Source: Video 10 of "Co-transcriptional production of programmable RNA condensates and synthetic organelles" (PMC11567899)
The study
The authors design star-shaped, four-armed RNA strands (nanostars) that fold while T7 RNA polymerase transcribes them from DNA templates. Arms end in self-complementary kissing loops; the A and B designs carry different loops meant to bind only their own type. No living cells are used: the "synthetic cells" are water-in-oil droplets holding the transcription mix.

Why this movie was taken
A third nanostar, the linker L, has two A-type and two B-type loops, so it can bind both. Seven panels, left to right, have linker template fractions [L-T]/([A-T]+[L-T]+[B-T]) of 1/21, 1/15, 1/11, 1/7, 1/5, 1/3 and 1/2, with equal A and B templates. Red: malachite green bound to the aptamer in A. Cyan: DFHBI bound to the Broccoli aptamer in B. Both together look white. Epifluorescence, 30 °C, contrast enhanced per image stack, so do not compare brightness between panels. Frames every 15 min for 10 h, then every 30 min; clock 0 to 48 h 30 min. Zero is the start of imaging, 1–2 h after mixing. Scale bars 50 µm.

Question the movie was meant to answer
How does the amount of linker template affect where the A and B signals appear within droplets over time?

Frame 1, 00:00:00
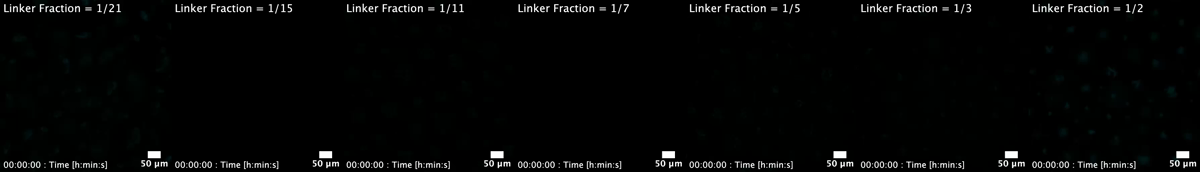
Each water-in-oil droplet is a cell-sized reactor in which T7 RNA polymerase copies DNA templates into RNA nanostars that fold as they are made. Each star is a four-armed node, and its kissing loops pair with loops of the same type, so once enough stars accumulate, their multivalent, reversible bonds should condense them into RNA-rich networks, much as multivalent molecules build membraneless organelles in cells. A and B ignore each other by design and should form separate phases. The linker L, with two loops of each type, can bridge them, lowering the cost of A–B contact. The series from 1/21 to 1/2 therefore asks how much bridging RNA it takes to go from separate condensates, probably through adhering ones, to one mixed phase. Malachite green reports A and DFHBI–Broccoli reports B, but L has no stated label, so its action must be inferred from where A and B sit.

Transcription has been possible for 1–2 h, yet little folded, dye-bound aptamer is detectable. Faint, mostly Broccoli signal marks scattered spots or patches at 1/21 and 1/2, while the other populations are nearly dark. Separate A and B domains cannot yet be resolved. Because contrast is set per panel, this darkness does not show that RNA is absent, or that linker changes its synthesis.

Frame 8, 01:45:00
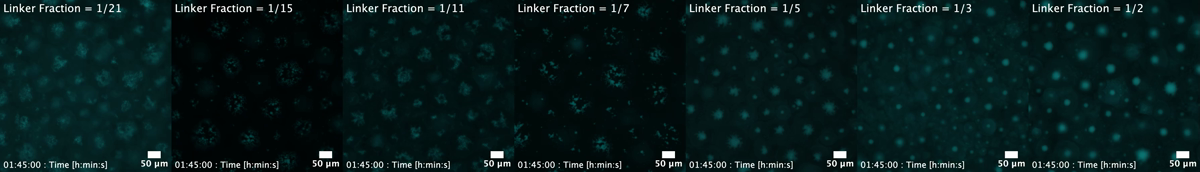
T7 RNA polymerase is now making enough B nanostars for their kissing loops to condense them, so DFHBI–Broccoli signal rises in every population and gathers into RNA-rich bodies. From 1/21 to 1/7, B builds ragged clusters of many small pieces within a droplet, branched at 1/7 and mesh-like at 1/21. At 1/5 it forms single bodies with spiky outlines, and at 1/3 and 1/2 compact bodies that are already fairly smooth.

In this study's linker-free droplets with equal A and B templates, B at the same time sits in separate round beads. The ragged clustering therefore goes with L, which probably makes small A and B condensates stick on contact before they can round up.

Malachite green is already above zero in the same clusters and bodies, so some folded A has joined them, but it is too weak here to say which gaps it fills. The display is scaled to the whole recording, so weak A signal does not mean little A RNA, and the later start of signal at 1/15 and 1/7 cannot be read as slower transcription.

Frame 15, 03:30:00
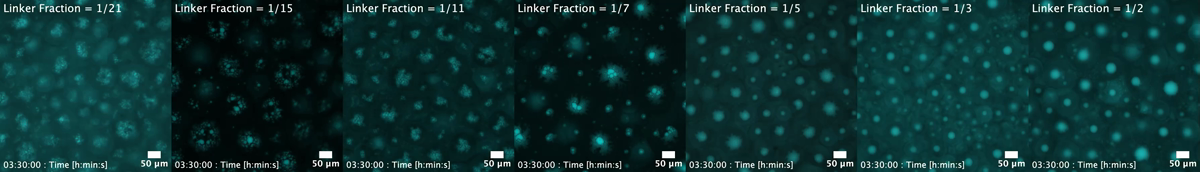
T7 RNA polymerase keeps supplying nanostars, and the condensates now both grow and coarsen, with Broccoli signal rising in every population. At 1/15, several grains in a cluster give way to fewer, larger, rounder beads, and the hollow centre of one cluster fills. This suggests that B is fluid enough for kissing loops to swap partners, letting pieces fuse and relax, although newly made RNA joining existing beads would also enlarge them. Many beads stay clustered but unfused.

At 1/7 the scattered pieces consolidate faster, becoming dense cores with ragged fringes and, in places, persistent dark notches. At 1/5 the bodies round up, while those at 1/3 and 1/2 swell smoothly. At 1/21 the mesh brightens but stays fragmented. So the 1/7 population no longer fits with the ragged low-linker group.

Malachite green, though still weak, rises inside the same bodies, so A is condensing alongside B. At 1/7 it is about 1.7 times stronger relative to Broccoli in the fringes than in the dense cores, which suggests B-rich cores inside an A-richer surround. At 1/3 and 1/2 the ratio is the same throughout, as expected if L lets A and B share one network. Finer domains cannot be judged yet.

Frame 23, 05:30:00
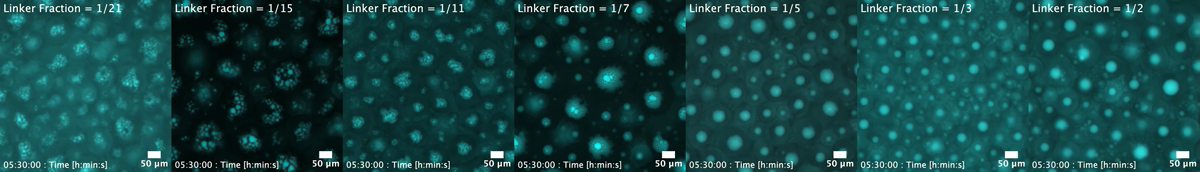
T7 RNA polymerase is still feeding the condensates. This is clearest at 1/3, where several droplets show a faint outline around a single round body. These bodies enlarge gradually without visible mergers, so newly made nanostars are probably joining them directly. Their smooth, round shape suggests that kissing loops rearrange fast enough for surface tension to keep up with growth. Malachite green marks the same round bodies at 1/5, 1/3 and 1/2 as Broccoli does, so A is growing in with B rather than beside it.

At low linker, B remains divided. Beads at 1/15 become larger and rounder yet stay packed in clusters, and faint malachite green flecks are just emerging in the gaps between them. This is the first direct support for A condensates wedged between fluid B beads that would otherwise fuse. The grains at 1/21 and 1/11 sharpen into lumps.

At 1/7, the fringes fill in around a brighter B core, often off-centre, making a rounder body. Malachite green covers the fringe as well as the core and is about 1.5 times stronger relative to Broccoli there, so the dimmer surround is probably an A–B–L mixture rather than merely thin or out-of-focus B.

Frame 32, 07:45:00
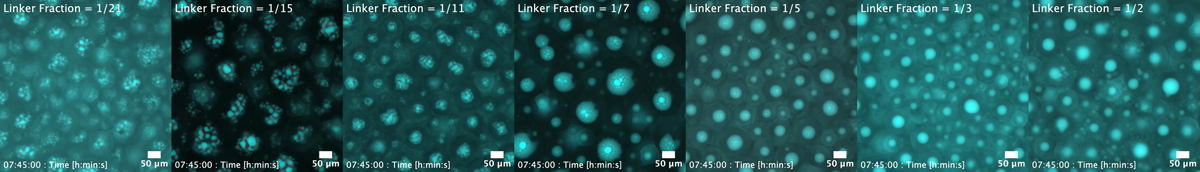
A now stands out from B at low linker. At 1/15, malachite green flecks strengthen in the gaps between B beads, and on the scale of single beads the two reporters have become mutually exclusive. A condensates therefore sit among the B beads and probably keep them from fusing. How much L contributes to the A–B contact cannot be read directly, but A and B do not stick together in this study's linker-free droplets.

At 1/7, spikes retract and notches shrink over two hours, so the RNA network flows, but slowly, as surface tension rounds it. Small B-rich cores nevertheless persist side by side inside a dimmer, mottled body. That body has a clear edge, and malachite green marks all of it, so it is probably a linker-bridged A–B–L mixture enclosing B-rich domains. Two such bodies in one droplet have come into contact.

At 1/5 to 1/2, bodies remain round, and A and B signals coincide in them. The abrupt brightening of some at 1/3 goes with a shift of the droplets, so it is not sudden RNA synthesis. Grains at 1/21 gather into fewer, larger beads, and lumps at 1/11 become more compact.

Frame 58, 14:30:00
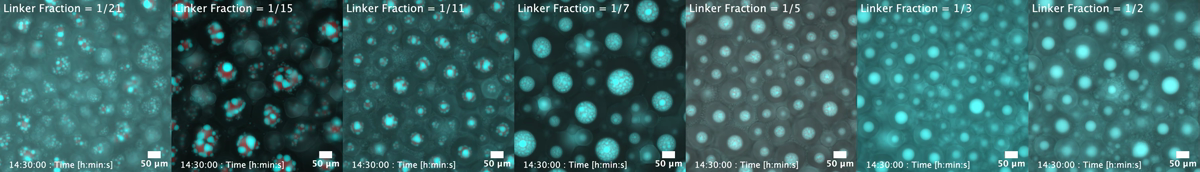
B signal has levelled off since about 11:00 while malachite green keeps rising in every population, so A can now be placed. Either B reporter is used up or saturated, or A folds, binds dye or is made more slowly. At low linker, A and B form separate phases that adhere. At 1/15, small domains merge into fewer, larger A and B blocks. At 1/11 the B pieces of most clusters fuse into one large core, rimmed by A and small B satellites. One 1/21 cluster becomes a short chain of alternating A and B that turns as a unit, as expected if the phases stick, probably through L at their interface.

At 1/7, two touching bodies fuse through a peanut shape and round up over several hours, showing a viscous but fluid network. Fine mottling spreads through the bodies around the dense B cores, several of which persist, suggesting that L is holding A and B in small domains.

At 1/5, malachite green overlaps Broccoli in bodies that are turning grainy, the first hint of demixing inside them. At 1/3 and 1/2 the two signals coincide closely in smooth bodies, A being simply fainter on this display, so mixing there is supported down to the resolution.

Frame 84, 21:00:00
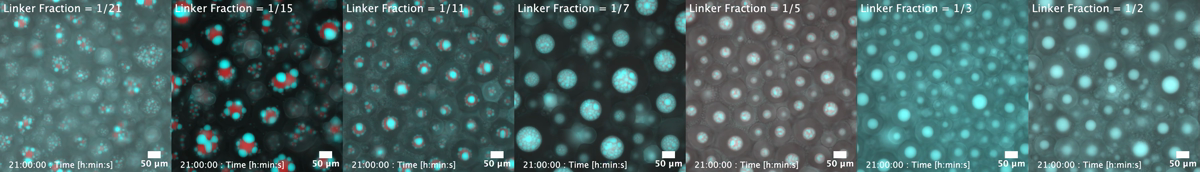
The condensates now reorganise mainly inside, as A and B domains coarsen within bodies that barely change in size. At 1/7, fine mottling opens over six hours into broader B patches and strands, clearest in the largest body, and malachite green begins to show in the gaps. These bodies therefore look more like a mosaic of B- and A-rich domains than a uniform mixture. L probably slows coarsening by lowering A–B interfacial tension and tying the domains together, without stopping it. Compact B cores persist in some bodies, while in another the core gives way to patches, or is hidden as the body turns.

At 1/15, the A pieces merge into a near-continuous central mass with rounded B lobes attached around it. The phases stay adhered without engulfing each other, as expected when bridging makes contact favourable but not mixing.

At 1/5, the internal grain has resolved into small B patches with A between them, so A and B, which rose and fell together inside these bodies before, now alternate on a fine scale. L at this level delays demixing rather than preventing it. Bodies at 1/3 and 1/2 hardly change in shape, and A keeps rising in step with B's distribution there, without domains.

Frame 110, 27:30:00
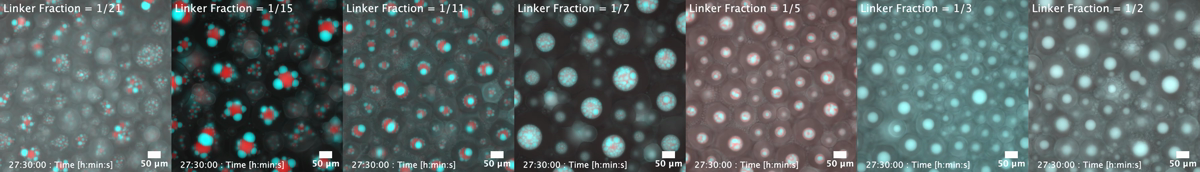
The A and B networks are now sorting themselves inside the 1/5 condensates. Small B patches join into central cores or bars, while malachite green strengthens at the rim and between them; one body forms a B band flanked by A by about 25:00, and it later tilts. Outer size hardly changes, so this is internal rearrangement rather than growth. Rising A signal makes the domains easier to see, but the merging of B patches shows real coarsening.

At 1/7, A shows more clearly between B patches that remain divided. At 1/15, several B lobes of one cluster merge into a large B body against A, while other clusters remain rosettes around an A centre. At 1/11, the A rims around the B cores become broader masses, and several clusters now show one large B lobe beside A, with small B satellites left on the A side. Fewer, larger lobes cut the interface the phases must keep, as fluid but immiscible partners should.

Bodies at 1/3 and 1/2 stay uniform while A signal climbs and B signal holds steady, and the two match throughout each body. This is consistent with one L-bridged network, though subresolution domains remain possible.

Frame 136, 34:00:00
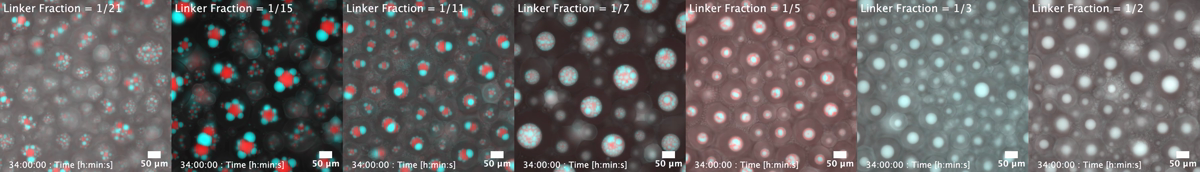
The 1/5 condensates keep demixing inside bodies of nearly constant size, so B patches become fewer and more compact. In one large body, an irregular B patch draws in its arms into a blunter, still angular block, while A forms a more continuous surround. In smaller bodies B bars shorten into round cores, yet in others a B band and a B crescent around an A pocket persist. Kissing loops therefore still exchange, but slowly. A surrounding B suggests that A better tolerates contact with the dilute phase, although overlapping domains in depth could mimic a shell.

Low-linker clusters have not yet stopped. At 1/15, a small B lobe of a large rosette meets its neighbour at about 29:00 and rounds into it within an hour, leaving four main lobes on the A centre. At 1/11, more clusters show one large B lobe on one side of an A mass, partly because they turn and present the pair side-on.

At 1/7, A traces clearer seams between B domains, which stay divided, probably because L stabilises their interfaces.

Bodies at 1/3 and 1/2 remain uniform. A signal rises in bodies and haze together against steady B signal, keeping the same distribution as B, as one mixed phase would.

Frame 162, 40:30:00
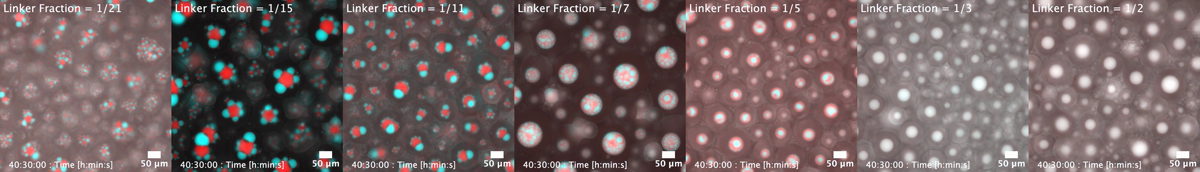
The 1/5 condensates finish resolving into cores and shells. In one large body the angular B block rounds into a single central core inside an A rim between about 36:00 and 40:30. In another, the A pocket beside the B crescent disappears over the same hours, leaving a round B core wrapped in A. Both keep their outer size, so surface tension between fluid A and B is still doing work there. B bars and divided patches persist in other bodies, so each droplet relaxes at its own pace.

At 1/15, one large rosette turns slightly as a unit by about 36:00, keeping four main B lobes on its A centre, so the phases remain firmly adhered, probably through L at the interface. Joining the lobes would reduce total surface, but they would have to slide or deform around the A core, so lobe number probably records earlier fusions rather than the lowest-energy state. At 1/7, A seams and B domains persist with little further coarsening.

At 1/3, bodies and haze reach nearly balanced signal without resolvable domains. Broccoli signal holds steady while malachite green rises by nearly a fifth, so the shift comes from more dye-bound A, newly made or newly folded, and not from loss of B. Bodies at 1/2 stay uniform.

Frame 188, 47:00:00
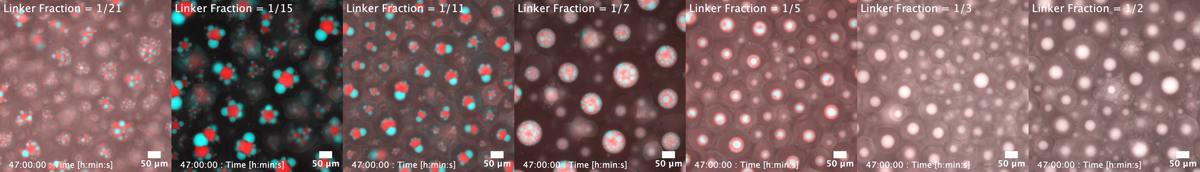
The RNA condensates have reached a nearly fixed architecture, and linker level still sets it. At 1/21 to 1/15, A and B lobes stay adhered but distinct. At 1/11, clusters still turn until most large ones lie as one B lobe beside an A mass carrying small B satellites, their partners unchanged. Bodies at 1/7 keep a mosaic of B domains divided by A seams, and 1/5 bodies keep B cores or patches within A-rich surrounds. With so little coarsening over six hours, these are probably long-lived, slowly relaxing states rather than proven equilibria.

The clear change in signal is at 1/3, which passes gradually from near balance to malachite green-weighted in bodies and haze together. Broccoli signal there stays within about 1 percent, so fading of B's reporter is not the cause; dye-bound A is still increasing. Bodies do not visibly swell, so late folding or dye binding of A already present is as likely as continued transcription. In this study's droplets with non-sticky stars, malachite green likewise keeps climbing after Broccoli has levelled off, so this lag belongs to A and its reporter rather than to the linker. No A rim or B core emerges at 1/3 or 1/2, which supports L-bridged mixing down to what this microscope resolves.

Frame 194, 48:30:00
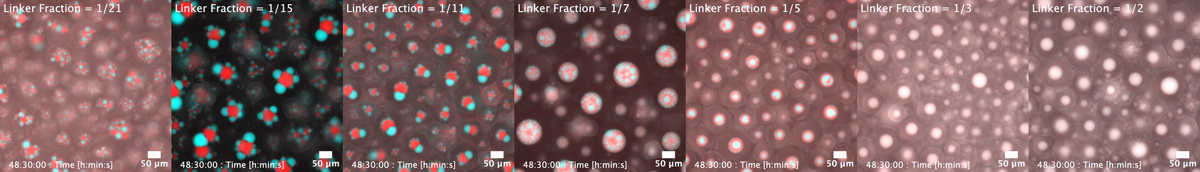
The RNA networks barely rearrange over this last hour and a half. At 1/15 and 1/11 the adhered A and B lobes keep their number and partners. The B domains at 1/7 and 1/5 neither merge nor break up, so relaxation there is now much slower than this interval.

At 1/3, malachite green weighting creeps slightly further, by about 3 percent in bodies and haze together, while Broccoli signal and body size hold. Dye-bound A is thus still increasing, through slow transcription, folding or dye binding, without changing where A sits.

Linker template fraction has thus moved the system from adhering but separate A and B phases (1/21 to 1/11), through divided domains within one rounded body (a mosaic at 1/7, B cores or patches in A-rich surrounds at 1/5), to apparently mixed bodies (1/3 and 1/2). L probably does this by making A–B contact progressively cheaper, although template fraction need not equal the fraction of folded L RNA, and domains below this microscope's resolution remain possible.

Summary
T7 RNA polymerase transcribes nanostars that fold and join through kissing loops, and linker L can tie the A and B networks together. Little folded, dye-bound RNA was detectable at 00:00. By 01:45, B had condensed in every population: as ragged clusters up to 1/7, spiky single bodies at 1/5 and smooth ones above it, with weak A signal already in the same places. By 05:30, B beads at 1/15 were rounder but unfused, with A flecks emerging between them, while 1/7 bodies were rounding up around B-rich cores. B signal levelled off by about 11:00; A signal rose to the end. By 14:30, low-linker droplets held adhering A and B blocks, and two 1/7 bodies had fused slowly, as a viscous fluid would. Domains then coarsened inside 1/7 and 1/5 bodies of constant size. At 1/15, B lobes still fused near 29:00, and at 1/11 clusters became A–B pairs with B satellites. At 1/5, large bodies resolved into B cores in A shells as late as 36:00–40:30. Bodies at 1/3 and 1/2 stayed uniform. After about 41:00, little but turning and rising A signal remained.

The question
More linker template moves A and B from separate, adhering lobes (1/21 to 1/11), through domains inside one rounded body (1/7 and 1/5), to coincident signals without domains (1/3 and 1/2). The 34:00 and 48:30 frames show all three states. The study's linker-free droplets supply the missing end point: separate, round A and B bodies that do not clump, so adhesion itself goes with L. Its confocal views, taken later, show A and B domains within 1/7 bodies and a B core in an A shell with small B patches on its surface at 1/5, so that shell is not just overlap in depth. Linker also affects timing: inner domains become visible later at 1/5 than at 1/7. The movie answers the spatial question clearly up to 1/5 and supports mixing at 1/3 and 1/2, where the two signals match closely, but cannot exclude domains below its resolution. L itself is unseen, so its bridging role is inferred.

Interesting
First, A looked absent for hours, but its signal was weak, not missing: it sat in the condensates from the first two hours and rose long after B levelled off. Non-sticky stars in the same study behave the same way, so I am fairly confident this lag comes from A and its reporter, not from linker or condensation. B fluorescence did not fade at 1/3, but limiting DFHBI could explain its plateau. Quantifying both RNAs over time and adding more dye would separate synthesis from folding and dye supply.

Second, 1/15 rosettes kept several B lobes around an A centre for many hours, although two lobes that met did fuse. The lobe number may therefore be a trapped record of which lobes touched; I am fairly confident of the persistence, less so of the cause. Gentle heating and cooling should reduce the lobe number if so.

Third, 1/5 bodies looked mixed before demixing into cores and shells. L may only slow coarsening, or its share may fall as transcription proceeds; I cannot choose. It is also striking that B lobes sit outside A at 1/15 and 1/11 but a B core sits inside A at 1/5, so L may change which phase better tolerates the dilute phase. Labelling L, stopping transcription early and time-lapse confocal imaging would test both.

